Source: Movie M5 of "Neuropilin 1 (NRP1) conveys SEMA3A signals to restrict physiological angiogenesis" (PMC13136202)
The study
The authors use zebrafish embryos and cultured human endothelial cells to test what the receptor NRP1 and the secreted guidance cue SEMA3A do in blood vessel patterning.

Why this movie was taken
It is one of a pair of time-lapse movies of human umbilical vein endothelial cells (HUVECs) mixed with HEK 293T cells, which are either mock transfected or express SEMA3A. From the file order this is probably the mock (control) co-culture, but no label confirms it. HUVECs express GFP (green, varying in brightness from cell to cell). Nuclei are stained with the cell-permeant dye Hoechst 33342, most likely the red channel; HEK cells do not carry the GFP label, so they should show only nuclear signal. Single panel, 54 frames; frame interval, total duration and scale are not given.

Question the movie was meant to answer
How do the HUVECs move and arrange themselves around HEK cells over time, and how often do cells of each type divide?

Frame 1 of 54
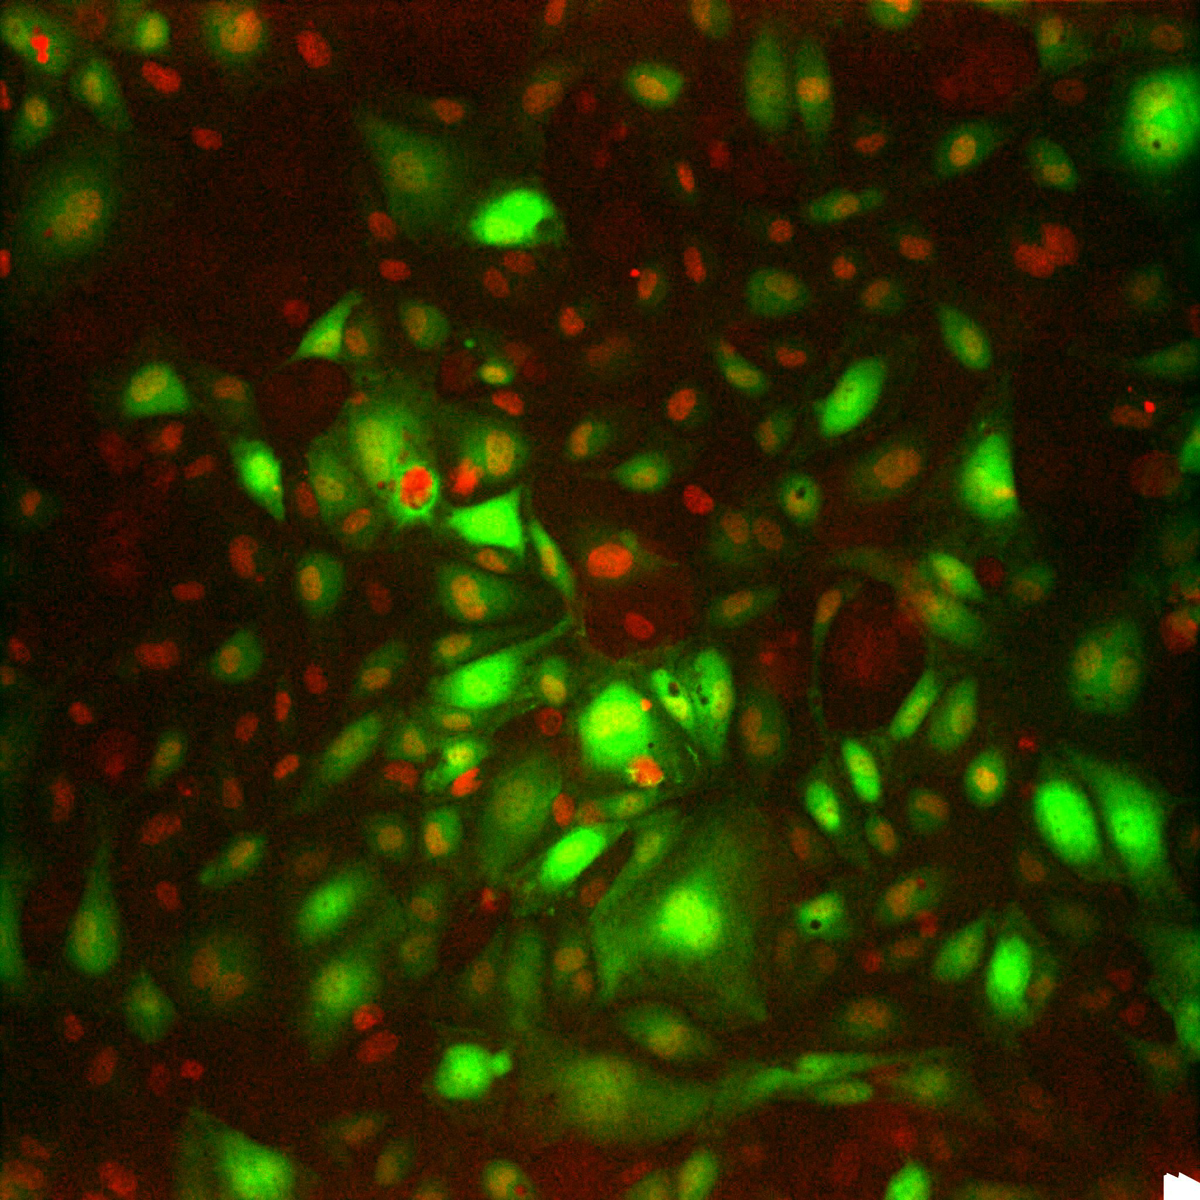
This is a mixed culture in which human endothelial cells (HUVECs) share a surface with HEK 293T cells. HUVECs normally crawl using actin-driven protrusions and adhere through VE-cadherin junctions, settling into a flat, contact-inhibited sheet. Their NRP1 serves as a co-receptor for VEGF-A and also binds SEMA3A, which in other work acts with plexins to collapse protrusions and repel cells. If the HEK cells are mock transfected, as the file order suggests, the movie asks how HUVECs move and divide beside them without added SEMA3A.

The HUVECs are already attached and spread, from compact spindles to one very broad, thin cell, and many lie side by side without strong common alignment. GFP varies widely, so some nuclei that seem to lack it may belong to dim HUVECs rather than HEK cells. Several rounded, GFP-poor patches with diffuse Hoechst signal are probably HEK clusters, perhaps piled out of focus. HUVECs already border them, and one curves a long, slender process around a patch, which could reflect either contact or a physical obstacle.

Closely paired nuclei may be recent daughters or binucleate cells. A rounded cell with intense Hoechst signal ringed by GFP could be mitotic, dying or engulfed, and a blebbed HUVEC looks stressed. One frame cannot show movement or separate these fates.

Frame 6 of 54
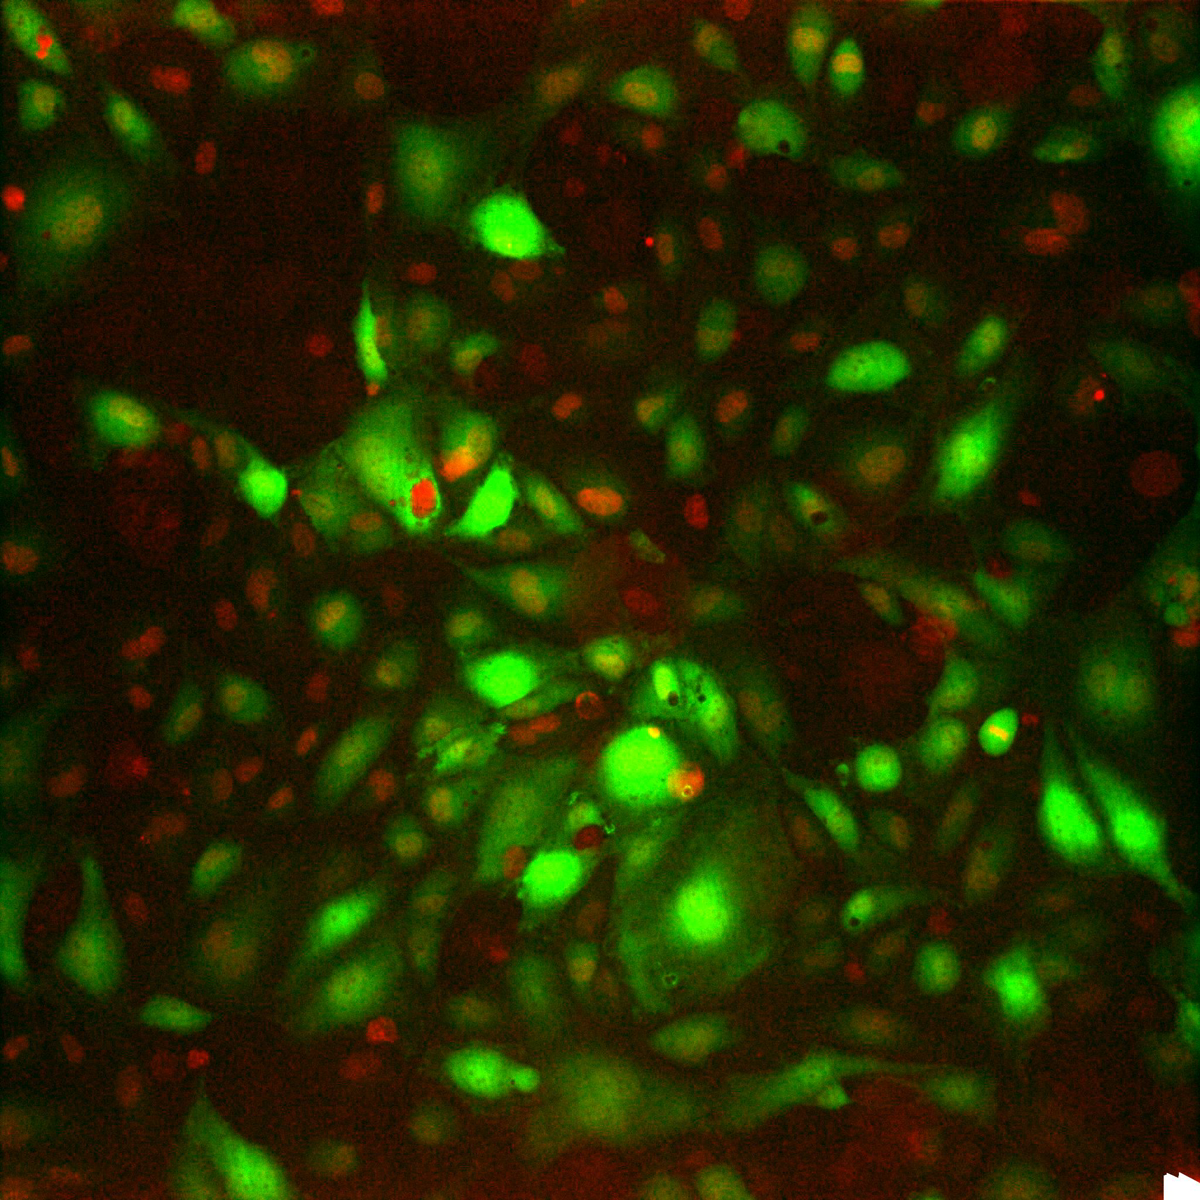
The HUVECs stay motile while at least one enters mitosis. Many shift by up to about a cell length and reorient without a shared heading, though some neighbours, such as the bright pair, stay together. The HUVEC that curved around the HEK patch slides along the patch's upper edge, and by frame 3 its slender tail has parted from the body. The stub left at the lower flank crumples into fragments by frames 5 and 6, so the rear adhesions probably held while actomyosin pulled the body on. That suggests the patch was something it crawled around, not a lasting attachment. Neighbours draw away too, and the GFP-poor ground around the patch roughly doubles; HUVEC retreat or spreading of the patch could both do this. The very broad HUVEC also draws in its corners.

A GFP-positive cell beside this patch's lower flank has rounded, with Hoechst signal compacted into a bar across the middle. This looks like a metaphase plate, but no separation is visible yet. Another HUVEC rounds up beside the torn tail fragments without a plate, so retraction is more likely than mitosis. The intense Hoechst body ringed by GFP persists undivided, weakening the mitosis reading and favouring a dying or engulfed cell.

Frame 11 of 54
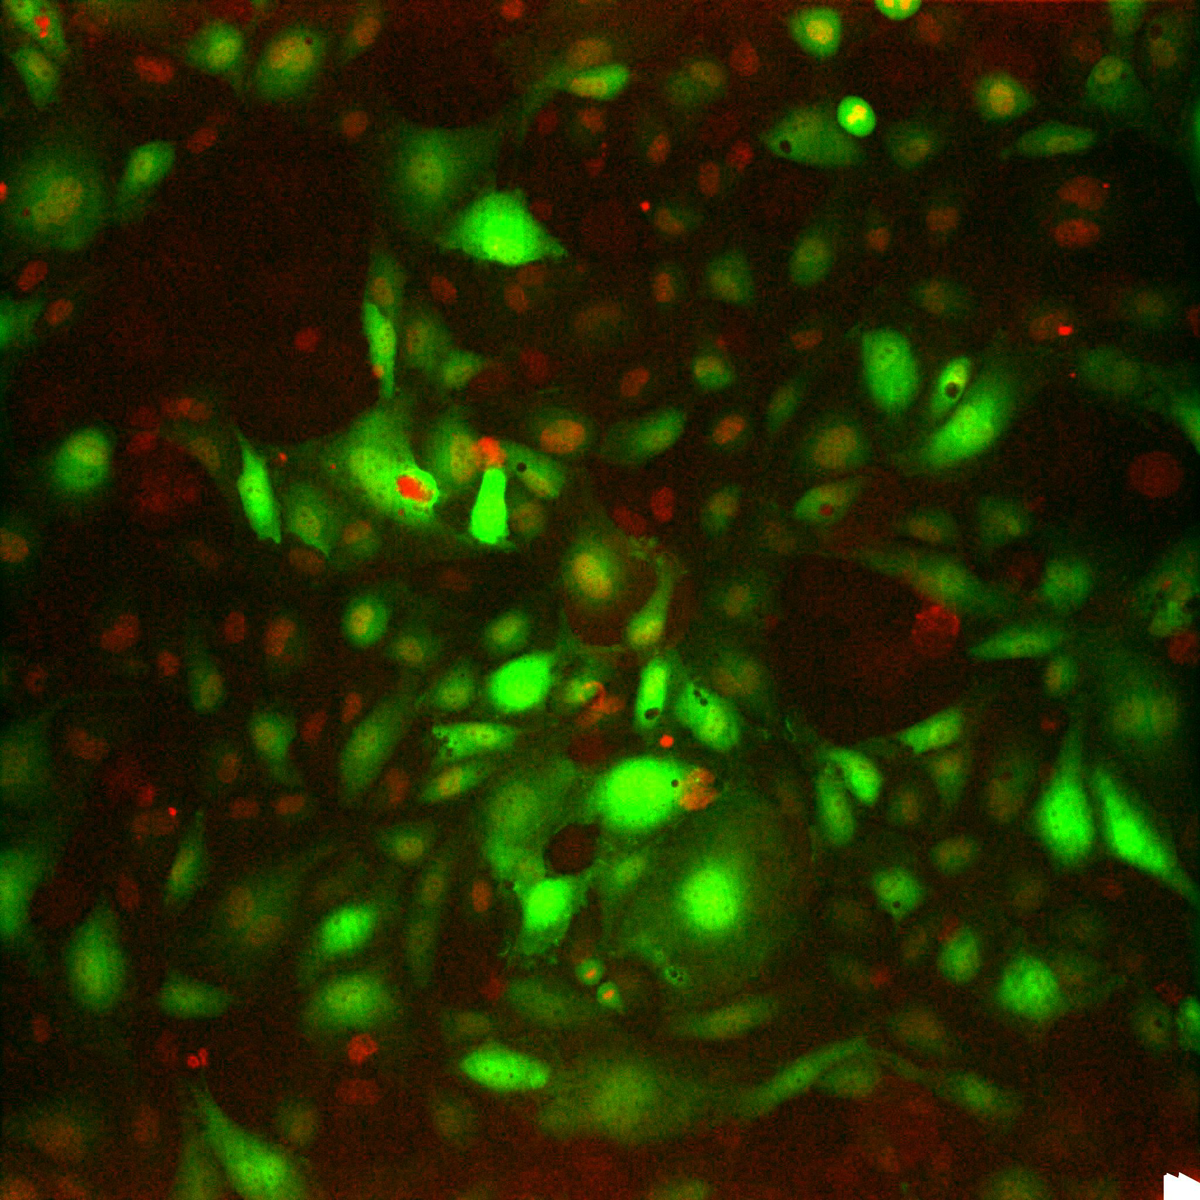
Three HUVECs divide, so these endothelial cells still cycle while touching HEK patches. The cell beside the large patch's lower flank, on a metaphase plate at frame 6, splits into two bodies with separate Hoechst bars by frame 7. A small HUVEC below the very broad one rounds up, condenses its chromatin by frame 9 and is two compact bodies by frame 11. A third, partly outside the field at the top, has two separate chromatin masses by frame 11. Below it, another cell rounds up over frames 7 to 9 and condenses its chromatin by frame 11, as in mitotic entry.

The HUVEC that had rounded beside the tail fragments flattens and elongates again, so its rounding was reversible and not death. Beside the swollen bright HUVEC, a Hoechst-rich body turns lumpy, probably a dying cell.

Two HUVECs move onto the faint central disc, one extending a slender process along its margin. The GFP-free nucleus first seen over the disc slides off its upper edge by frame 10 while the disc stays, so the disc is not simply that cell's flat body; it may be a surface both cell types cross. The large patch stays GFP-free as neighbours skirt it, and the clear ground around it reaches over twice its starting area.

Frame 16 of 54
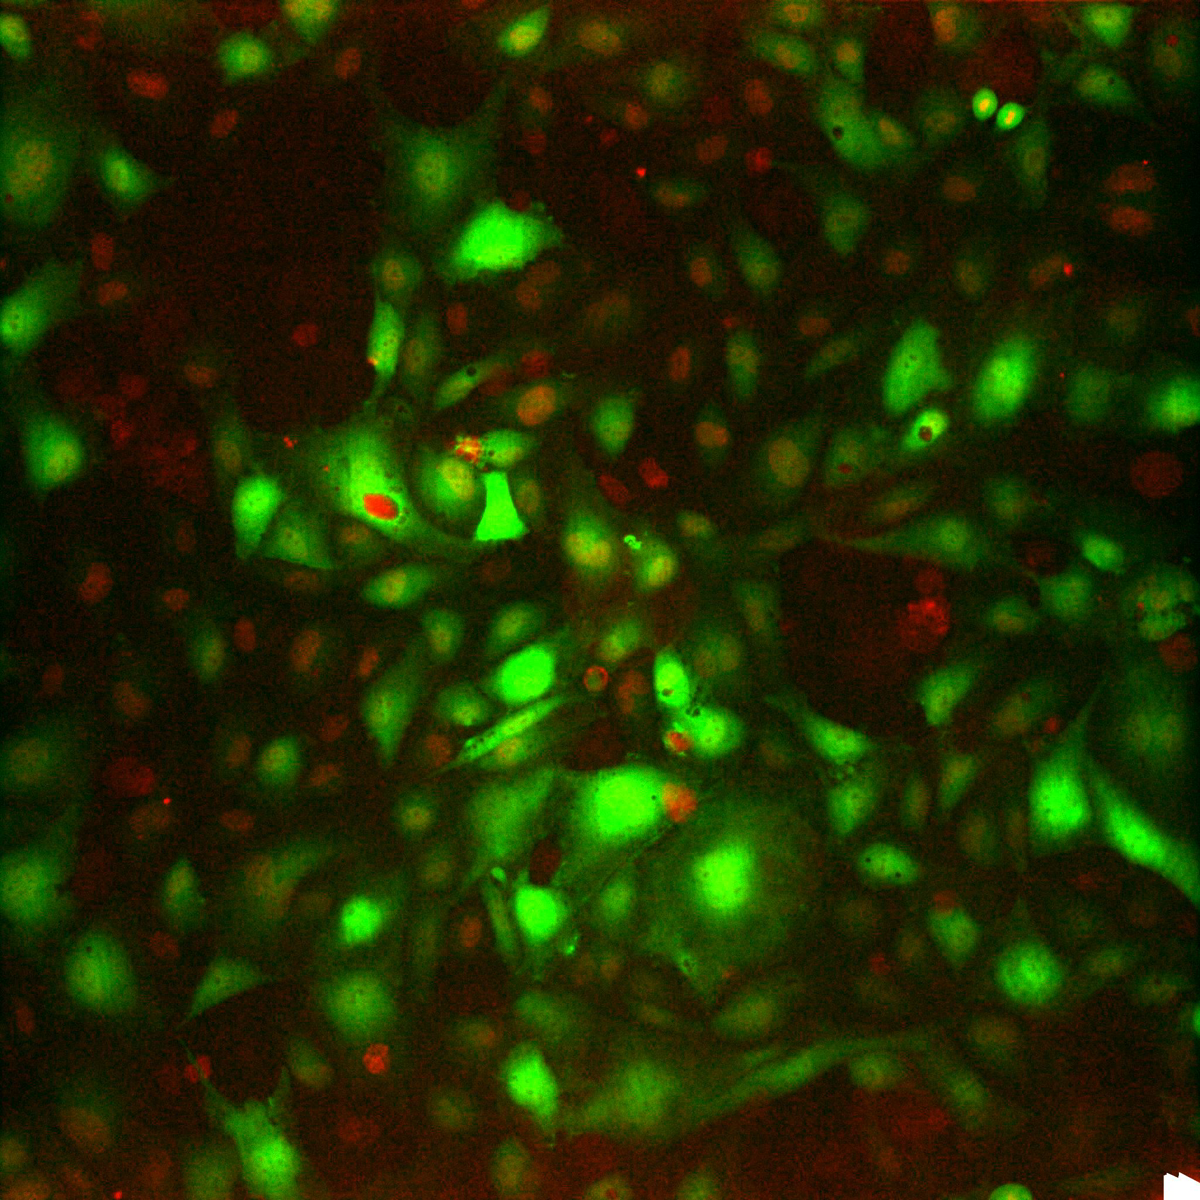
HUVEC proliferation continues, with three clear divisions clustered near the upper edge. The rounded cell that was condensing its chromatin forms a plate by frame 12 and separates by frame 13, an ordinary passage through metaphase without a long wait. A neighbour at the very edge rounds up by frame 12 and splits by frame 14. A third, still flat at frame 11, rounds up and divides by frame 16, so rounding to separation takes only a few frames. The first pair's daughters have already flattened again, presumably by rebuilding adhesions. I see no clear HEK division.

On the central disc, the slender HUVEC draws in its process and becomes compact, while another enters from below, supporting a crawlable surface. The large patch stays GFP-free, with HUVECs elongated along its rim.

The Hoechst-rich body above the wedge-shaped HUVEC hollows and fragments, as in a dying cell. The intense body ringed by GFP stays whole and moves with its bright host, which favours engulfment or tight attachment, though an abnormal nucleus remains possible.

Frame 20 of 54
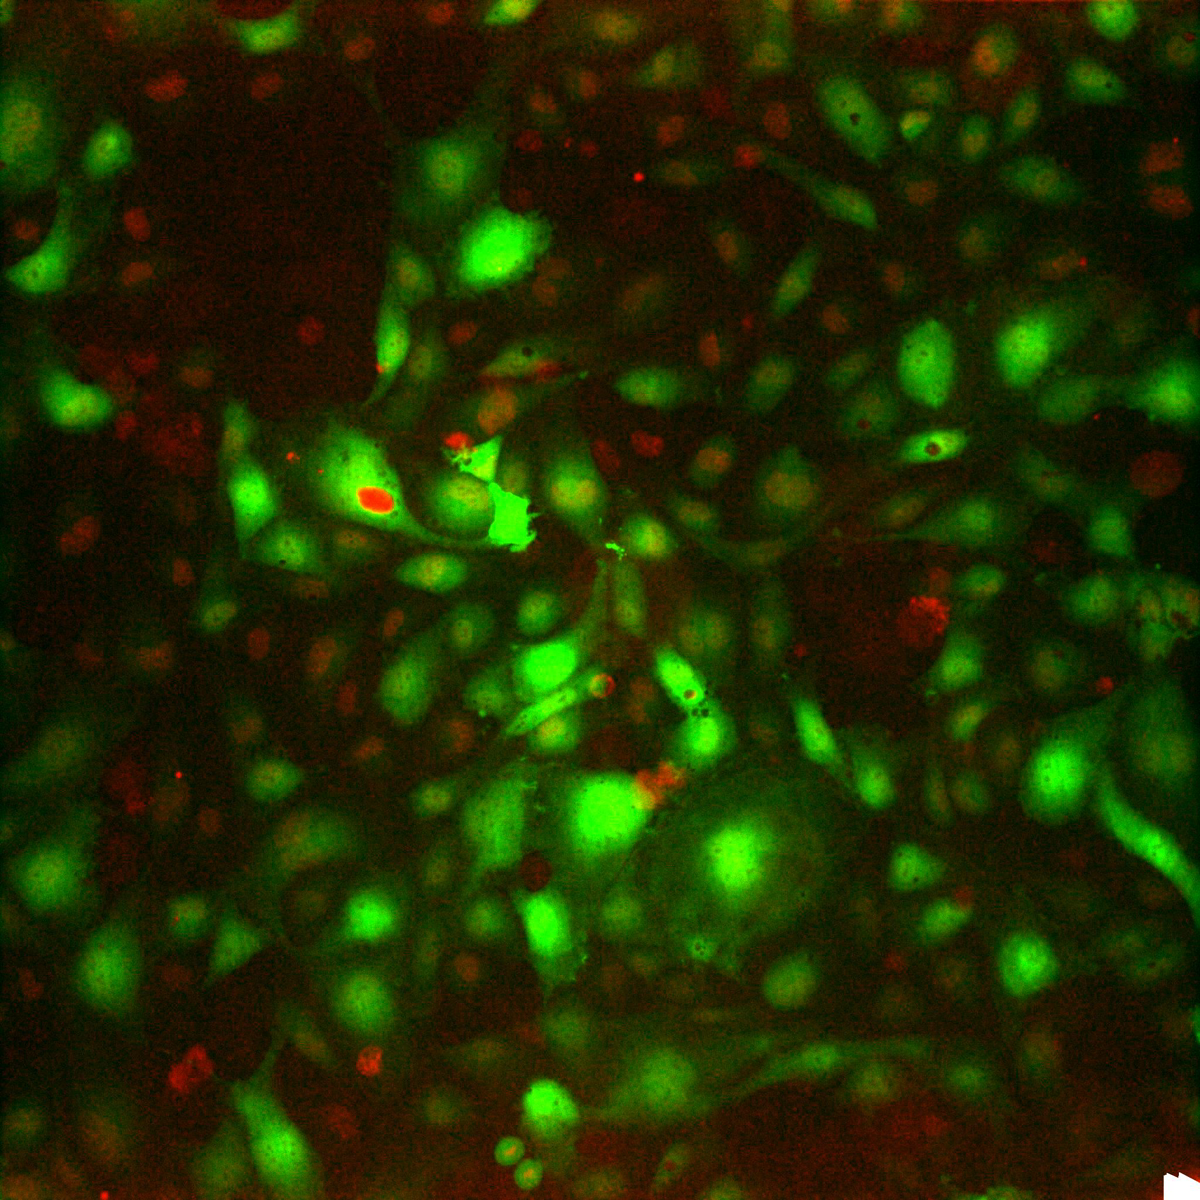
The HUVECs keep cycling and exploring the HEK-associated surfaces. A GFP-positive cell near the lower edge rounds up beside a bright neighbour by frame 18, carries a metaphase plate at 19 and is two separate bodies by frame 20, a new division. The last pair born near the upper edge has moved apart and begun to flatten, again within a few frames. HEK division is still not evident.

At the central disc, a bright HUVEC below it sends a long process upward from about frame 18, while a dimmer cell elongates beside it on the disc. This strengthens the idea of a permissive surface, although the process could be following its neighbour. The large patch keeps a GFP-free centre, but the clear ground shrinks by about a fifth from frame 16 as HUVECs edge in from its rim. The one at its lower edge draws in its slender tail and turns along a neighbour, so contact there is transient.

The wedge-shaped HUVEC keeps smooth sides until frame 19, then abruptly becomes jagged, suggesting contraction against remaining adhesions, possibly early injury. Two Hoechst-rich dying bodies gather against the swollen HUVEC; adhesion or passive drift could explain this, and uptake is not shown.

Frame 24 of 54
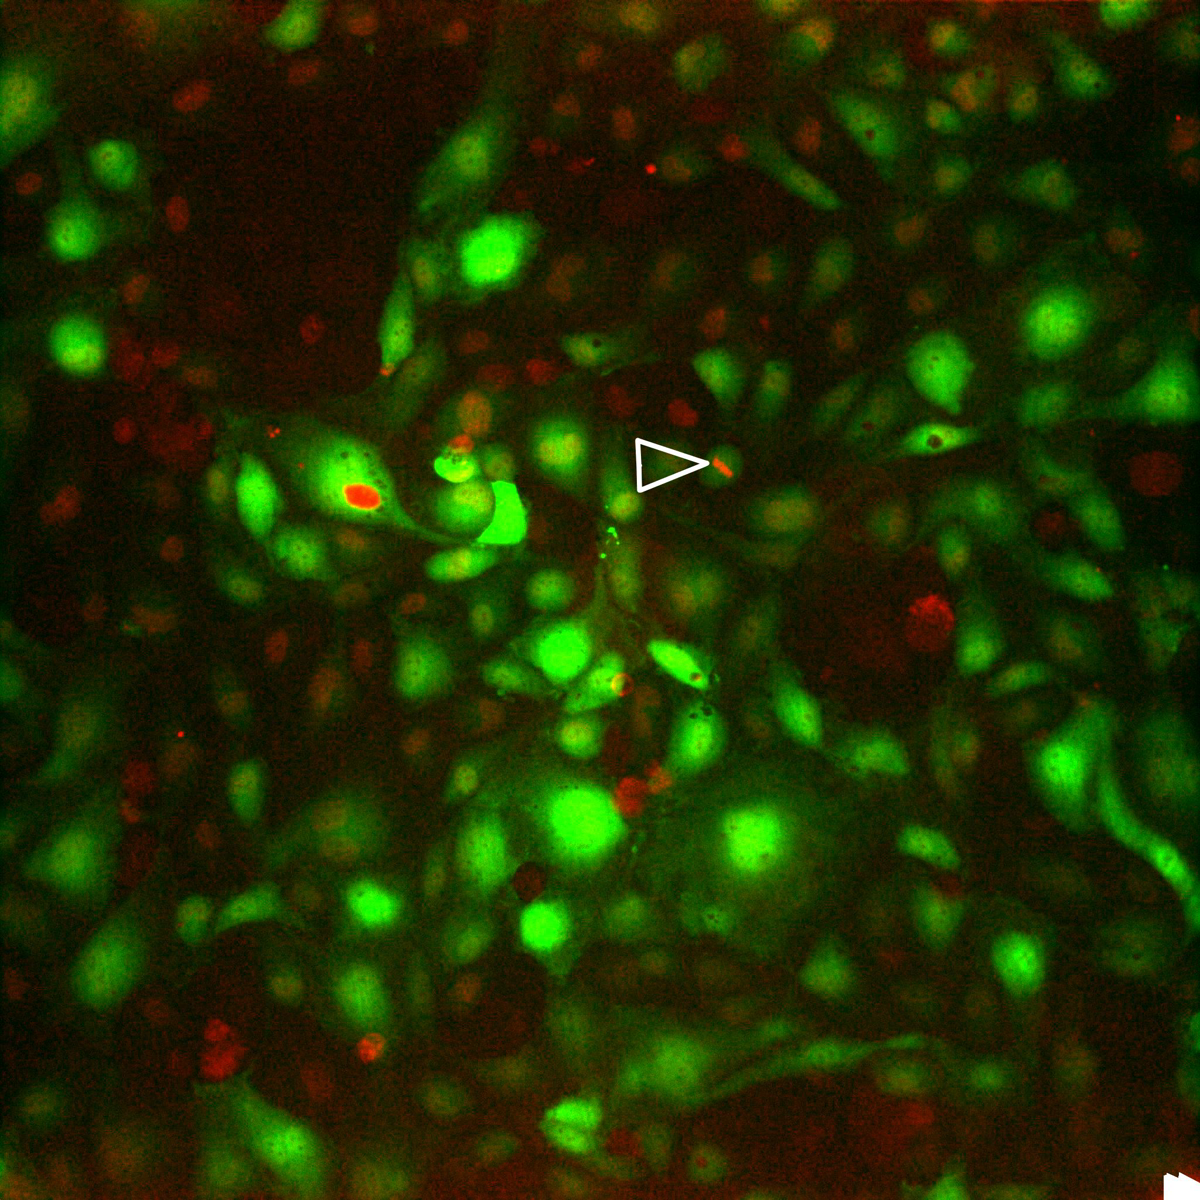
A weakly GFP-positive HUVEC above the large HEK patch enters mitosis, and the authors' arrowhead marks it. Its flat nucleus brightens and shrinks over frames 21 and 22, becomes clumped by frame 23 and forms a sharp plate by frame 24. This fits chromosome condensation followed by spindle alignment while the cell rounds up; anaphase has not begun. Its weak GFP fills the rounded cell at about three times the local background, which shows why low brightness alone cannot identify a HEK cell.

Near the lower edge, the bright HUVEC becomes two-lobed by frame 24. No condensed chromatin or plate appears, so two overlapping cells sliding apart explain this better than cytokinesis. The small daughters beside it are no longer compact from frame 21, probably because they respread.

The jagged HUVEC regains smooth, concave edges by frame 22, so its spikes were probably transient retraction fibres, weakening the early-injury reading. On the disc, the upward process thins, suggesting retraction; the bright specks near its tip were there before it arrived and are probably debris from another cell. The large patch keeps a GFP-free centre.

